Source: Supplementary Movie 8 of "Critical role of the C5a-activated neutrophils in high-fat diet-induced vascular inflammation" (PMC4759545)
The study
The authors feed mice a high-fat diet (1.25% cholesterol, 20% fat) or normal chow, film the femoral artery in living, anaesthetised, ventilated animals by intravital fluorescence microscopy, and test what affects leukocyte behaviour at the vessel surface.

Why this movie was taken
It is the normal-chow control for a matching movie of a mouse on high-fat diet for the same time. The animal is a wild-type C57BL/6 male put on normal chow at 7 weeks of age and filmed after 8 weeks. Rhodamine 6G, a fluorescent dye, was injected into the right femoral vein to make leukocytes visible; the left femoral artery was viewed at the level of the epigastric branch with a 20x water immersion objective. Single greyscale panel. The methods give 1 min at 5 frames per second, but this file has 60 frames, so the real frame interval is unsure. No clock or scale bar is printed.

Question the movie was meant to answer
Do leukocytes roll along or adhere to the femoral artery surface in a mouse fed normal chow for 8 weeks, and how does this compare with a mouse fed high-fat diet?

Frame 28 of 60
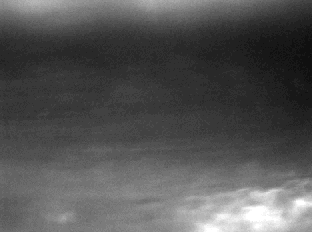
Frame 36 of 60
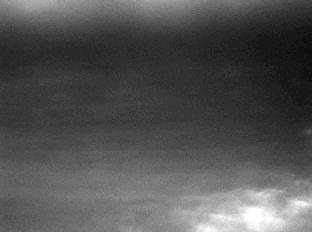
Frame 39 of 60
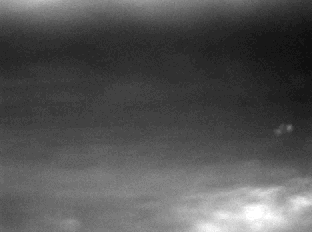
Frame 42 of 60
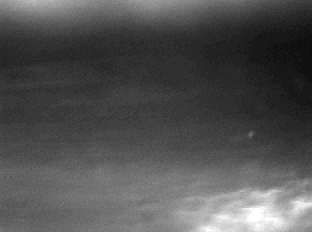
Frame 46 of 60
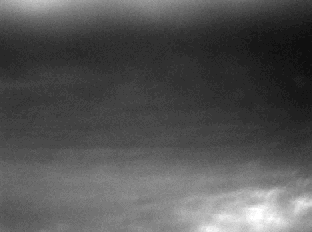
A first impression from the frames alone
The two rolling cells disappear one after the other at nearly the same place on the vessel. Frames: the leader is last distinct at frame 41. If the body left at frame 42 is the follower, as its pace suggests, it lies less than one body width beyond the leader's last position, and it is gone at frame 43. Each cell is therefore lost on reaching the same short stretch, not at the same moment. Inference: random bond failure would scatter the release points, while a shared point suggests something fixed, such as the edge of a small adhesive endothelial patch, a local rise in shear near the epigastric branch, or a wall that curves out of focus. The notes treat the two losses separately. With two cells, coincidence is possible, and the survivor could instead be a stalled leader.

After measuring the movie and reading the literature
Two rolling cells vanish at nearly one spot
In an artery of one mouse on normal food, two cells rolling in single file were lost one frame apart at almost the same spot, but because their spacing equals one frame's travel, the match says little about whether the wall has a special release point there.

The tests that could settle the cause (a z-stack, adhesion-molecule labelling, many rollers in this same vessel) cannot be run on this file, and the one clustering test that could be run came out against a shared release site.

Two bright bodies enter a chow-fed mouse's femoral artery, separate, and roll in file at about 11-14 pixels per frame. The first reader's observation holds for both trackable rollers, in one event in one mouse. The leader is last compact at x = 253.5 in frame 41 and the follower at 250.3 in frame 42, 3.2 pixels apart. Step size identifies the frame 42 body as the follower. Drift and repeated frames are excluded, and the fat stays sharp.

A faint streak near the leader's expected place in frame 42 first looked like a cell being swept off. With the follower subtracted and every frame kept as a control, it scores 3.91 against 3.70 and 3.61 in frames 40 and 9. It may be passing blood, so detachment is not shown. The follower dims without broadening before it vanishes, which leaves an optical cause possible.

Does the shared place mean a special site? One pair cannot say. The cells are about one step apart, so losses one frame apart must fall at the same place. Independent release gives a match within 4 pixels 4-11% of the time and within about one step 13-33%. A weak third body in frame 39 has no compact successor, perhaps a loss 30 pixels upstream.

In two high-fat movies, 38 and 53 track ends are no more clustered than chance (p = 0.82 and 0.29), with power of about 48% if a quarter of ends were shared. In a vehicle-treated chow mouse, three rollers in one lane were last strong within 4.6 pixels, but the range is 11.5 with weak traces included, other spots there end elsewhere, and the case was found by searching.

The text passages, Figures 1-3 and supplement report counts and no release positions. The nearest paper opened shows rolling cells detaching from edges of printed P-selectin. I found no map of release points in mouse arteries, in a limited search.

Judgement: a true coincidence in the pixels, most likely ordinary brief rolling with independent release (about 60%); loss of focus 17%, fixed site 15%.

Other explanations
1. Wall or path leaving focus. About 17%. For: follower peak falls 72, 68, 57, 51 over frames 39-42; no trace of detachment is established. Against: the follower does not broaden (sigma 2.27 to 2.07) and vanishes in one step; fat stays sharp, though it may lie at another depth. The deciding test, a z-stack, cannot be run.
2. Fixed release site (edge of an adhesive patch, or local shear). About 15%. For: 3.2 px match; movie 14 trio, last strong positions within 4.6 px (P(range within 5.5 px) = 0.02-0.22 for mean lives of 2-6 frames, calculated after seeing it). Against: one pair; no clustering in movies 7 and 5; trio range 11.5 px with weak traces; other spots end elsewhere; possible upstream third loss. Endothelial labelling and shear maps do not exist for this movie.
3. Linked pair (doublet, or platelets on one cell) released together. About 6%. For: one bright spot in frame 37, then 10-12 px apart; by the Figure 1 bar (about 0.7 micrometres per pixel, my unsure estimate) about one cell diameter. Against: losses fall one frame apart.
4. Frame 42 body is a stalled leader. About 2%. Against: step sizes.

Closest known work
Nearest: PMC3110418 (opened, passages): HL60 cells roll along edges of printed P-selectin bands and detach from them, so release set by receptor layout is known in vitro. Left as new: only one unproven pair in a living artery. PMC4759545 (source, opened): same movie, counts only. PMC3098847 (same group, opened, first 12,000 characters): same artery, dye and objective; counts adherent cells per box; no release map in what was read. PMC5663538 (opened, passages): rolling persistence depends on selectin type and density in a flow chamber. PMC11351379 (opened, passages): uneven adhesion molecules in septic lung microvessels, no rollers released. PMC10378177 (seen in search only): ICAM-1 hot spots for transmigration in inflamed gut.

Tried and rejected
Frame 42 streak as proof that the leader was swept off: rejected after the fair control, reversing my first reading of a check. Drift, repeated frames, sudden focus change: not found. Stalled leader: unlikely by step size. Clustered track ends in movies 7 and 5: not found, with limited power and an automatic tracker that can break or mislink tracks in crowded fields. Three-spot BIC values for frames 37 and 38 used unequal windows and were not used. A row of spots in movie 6 frame 44 is one fast streak.

